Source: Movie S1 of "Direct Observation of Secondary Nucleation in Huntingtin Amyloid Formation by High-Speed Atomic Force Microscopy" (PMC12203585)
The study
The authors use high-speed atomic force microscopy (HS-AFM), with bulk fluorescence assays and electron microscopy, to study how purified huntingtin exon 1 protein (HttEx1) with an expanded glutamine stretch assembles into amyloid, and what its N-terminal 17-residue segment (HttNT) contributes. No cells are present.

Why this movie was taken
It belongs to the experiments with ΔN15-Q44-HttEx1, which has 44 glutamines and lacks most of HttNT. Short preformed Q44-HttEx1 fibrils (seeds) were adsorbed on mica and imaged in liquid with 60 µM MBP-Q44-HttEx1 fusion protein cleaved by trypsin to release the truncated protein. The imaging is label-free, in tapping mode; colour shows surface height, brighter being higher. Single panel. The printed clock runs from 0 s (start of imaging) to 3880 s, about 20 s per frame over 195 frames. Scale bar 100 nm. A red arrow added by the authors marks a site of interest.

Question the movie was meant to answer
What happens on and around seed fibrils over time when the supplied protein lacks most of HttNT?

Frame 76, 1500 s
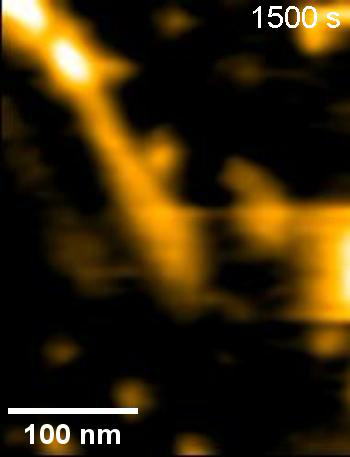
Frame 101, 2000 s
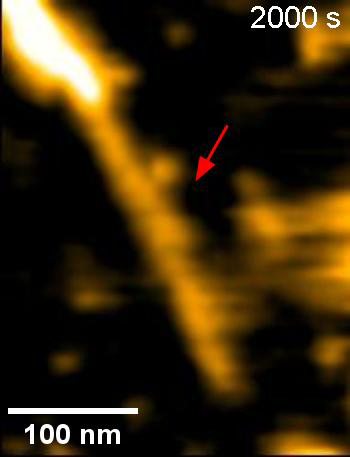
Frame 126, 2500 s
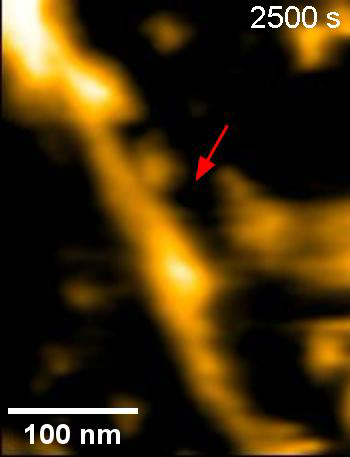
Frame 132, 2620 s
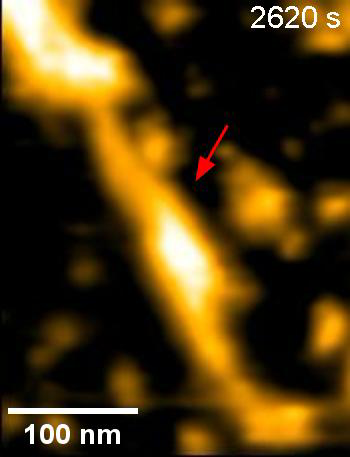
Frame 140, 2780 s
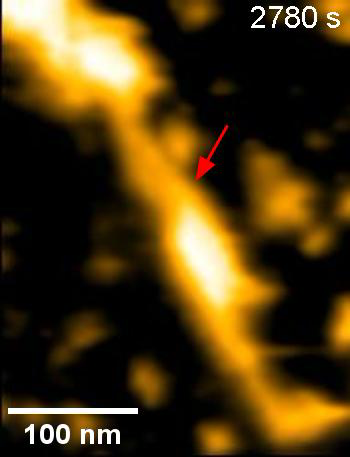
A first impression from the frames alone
The segment thickens where streaks from the mobile neighbour reached the shaft, and that neighbour then loses its tall material. Seen: at 1880-2000 s, streaks from the tall neighbouring assembly reach the shaft near the original seed end. At 2100 s streaks cross the field. By 2200 s a tall segment sits at that same place on the fibril, and by 2620 s the neighbour is only a few separate particles. Inference: a preformed, loosely held aggregate may have been captured by the fibril side, so the thickening need not be secondary nucleation or layering of soluble protein. Side growth by aggregate transfer would be a different mechanism and would change how side thickening is read. The notes treat the smear and the thickening separately. The order and place match, but no transfer was directly resolved, and tip dragging could have caused it.

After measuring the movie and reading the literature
Fibril thickens as nearby debris clears; link unproven
In one recording, a patch on a growing huntingtin fibril becomes taller within about two minutes just as a smeared neighbouring clump clears, but the whole scan changes quality at that moment and transfer of the clump to the fibril was never seen.

The deciding test, raw height volume in trace and retrace, cannot be run on these display images. There is one event, on one fibril, in one scan.

What is seen. A patch on the fibril becomes taller than the shaft on either side, from -16 in frames 95-103 to +69 by frames 113-117. The smeared neighbour loses most of its tall material between frames 106 and 107, so the loss comes with the onset, not after the thickening as first described. The rise takes about 100 s.

What favours capture of that clump. The rise across frame 106 is larger than at any of 58 other frames tested; 41-48% of the gain is present in the first clean frame; and the patch moves from 0.9 to about 4 nm toward the neighbour relative to flanking shaft. Frame 106 itself is streaked to the shaft.

What weakens it. Streak contact is usual: 20 of 30 frames between 70 and 99 had it, with no more change than the 10 without. Of two separate neighbour losses while shaft was present, one was followed by a gain. About half the gain comes after the loss, while the neighbour and control particles are nearly flat, and the patch later lengthens to roughly 90 nm. The upper fibril thickened earlier without streak contact. Nothing is seen crossing.

A shared cause is available. Particles across the field brighten at the same moment. Movie S2 shows the same jump, and its drift and brightness follow S1 at zero lag (x drift r 0.65 against 0.21; brightness 0.45 against 0.16). I infer one scan, in which imaging recovered as loose material cleared. S2 is then no independent repeat; its own neighbour vanished with only a small rise along the whole fibril, near saturation.

I lean to side growth from soluble protein with a sharpened onset (about 55%), with capture at about 27%. The mechanism is untested.

The patch is the authors' own example of secondary nucleation (Fig. S11). They write that no larger preformed aggregates were seen attaching and that sites appeared gradually. Here the onset is abrupt, and the published panels skip from 1900 to 2140 s. Side binding of protofibrils is known for amyloid-beta and lysozyme, and amyloid-beta clusters attach without growing. What is left is a caution about one showcased event, which the full uncropped raw scan could settle.

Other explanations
(A) Capture of a loose preformed aggregate, spontaneous or tip-assisted, then growth: about 27%. For: same frame, same rows, frame 106 streaked to the shaft, abrupt onset, offset toward the neighbour. Against: nothing seen crossing; 20 earlier contact frames had no distinct effect; of 2 separate neighbour losses with shaft present, only 1 was followed by a gain (frames 94-95: -18 to -19; frames 105-108: +44 to +49); about half the gain followed the loss. Mass balance undecided: visible loss about 417,000 grey units, but the clump leaves the frame and levelling dominates the segment excess.
(B) Display, levelling or tip change alone: about 12%. For: field-wide jump, shaft wider everywhere. Against: segment exceeds flanks and control particles for the frames followed, and keeps rising while controls are flat.
(C) Rearrangement of the fibril's own material: about 6%, untested.

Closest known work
Nearest: PMC12203585 (source, opened): same event, read as secondary nucleation, large-aggregate attachment argued against. Left as new: only the measured coincidence with the neighbour's clearing and the shared imaging change.
PMC7898819 (opened, passages): amyloid-beta and lysozyme protofibrils bind fibril sides; same idea of side capture, other proteins, and binding blocks secondary nucleation.
PMC10288637 (opened, passages): amyloid-beta 42 clusters formed in solution can attach to fibril sides but do not grow; argues against capture as the source of growth, in another protein.
PMC2951901 (opened, passages): high-speed AFM of lithostathine protofibrils joining laterally and stacking; filament to filament, not clump to filament.
PMC11506133 (opened, passages): liquid AFM of oligomers adsorbing on amyloid-beta 42 fibrils; no tracked transfer from a surface clump in the passages read.

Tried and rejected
38-of-94 contact count: withdrawn, because the shaft reached these rows only from frame 70; replaced by 20 of 30. My first estimate that a third of the gain was present at frame 107: replaced by 0.41-0.48. Peak ratio in frames 104-106: false, streaks cross the shaft (1.84 at frame 106). Box at y 375-410 as reference particle: scale bar, dropped. Gap box after frame 107: filled by the thickened fibril. Volume balance: sign depends on levelling. S2 fibril after 2100 s: saturated. Single-particle S1/S2 correlations: weak, 0.05-0.29, not above other lags in most pairs, so the shared-scan inference rests on drift, shaft brightness and the common jump. Front tracking: too noisy for a rate.

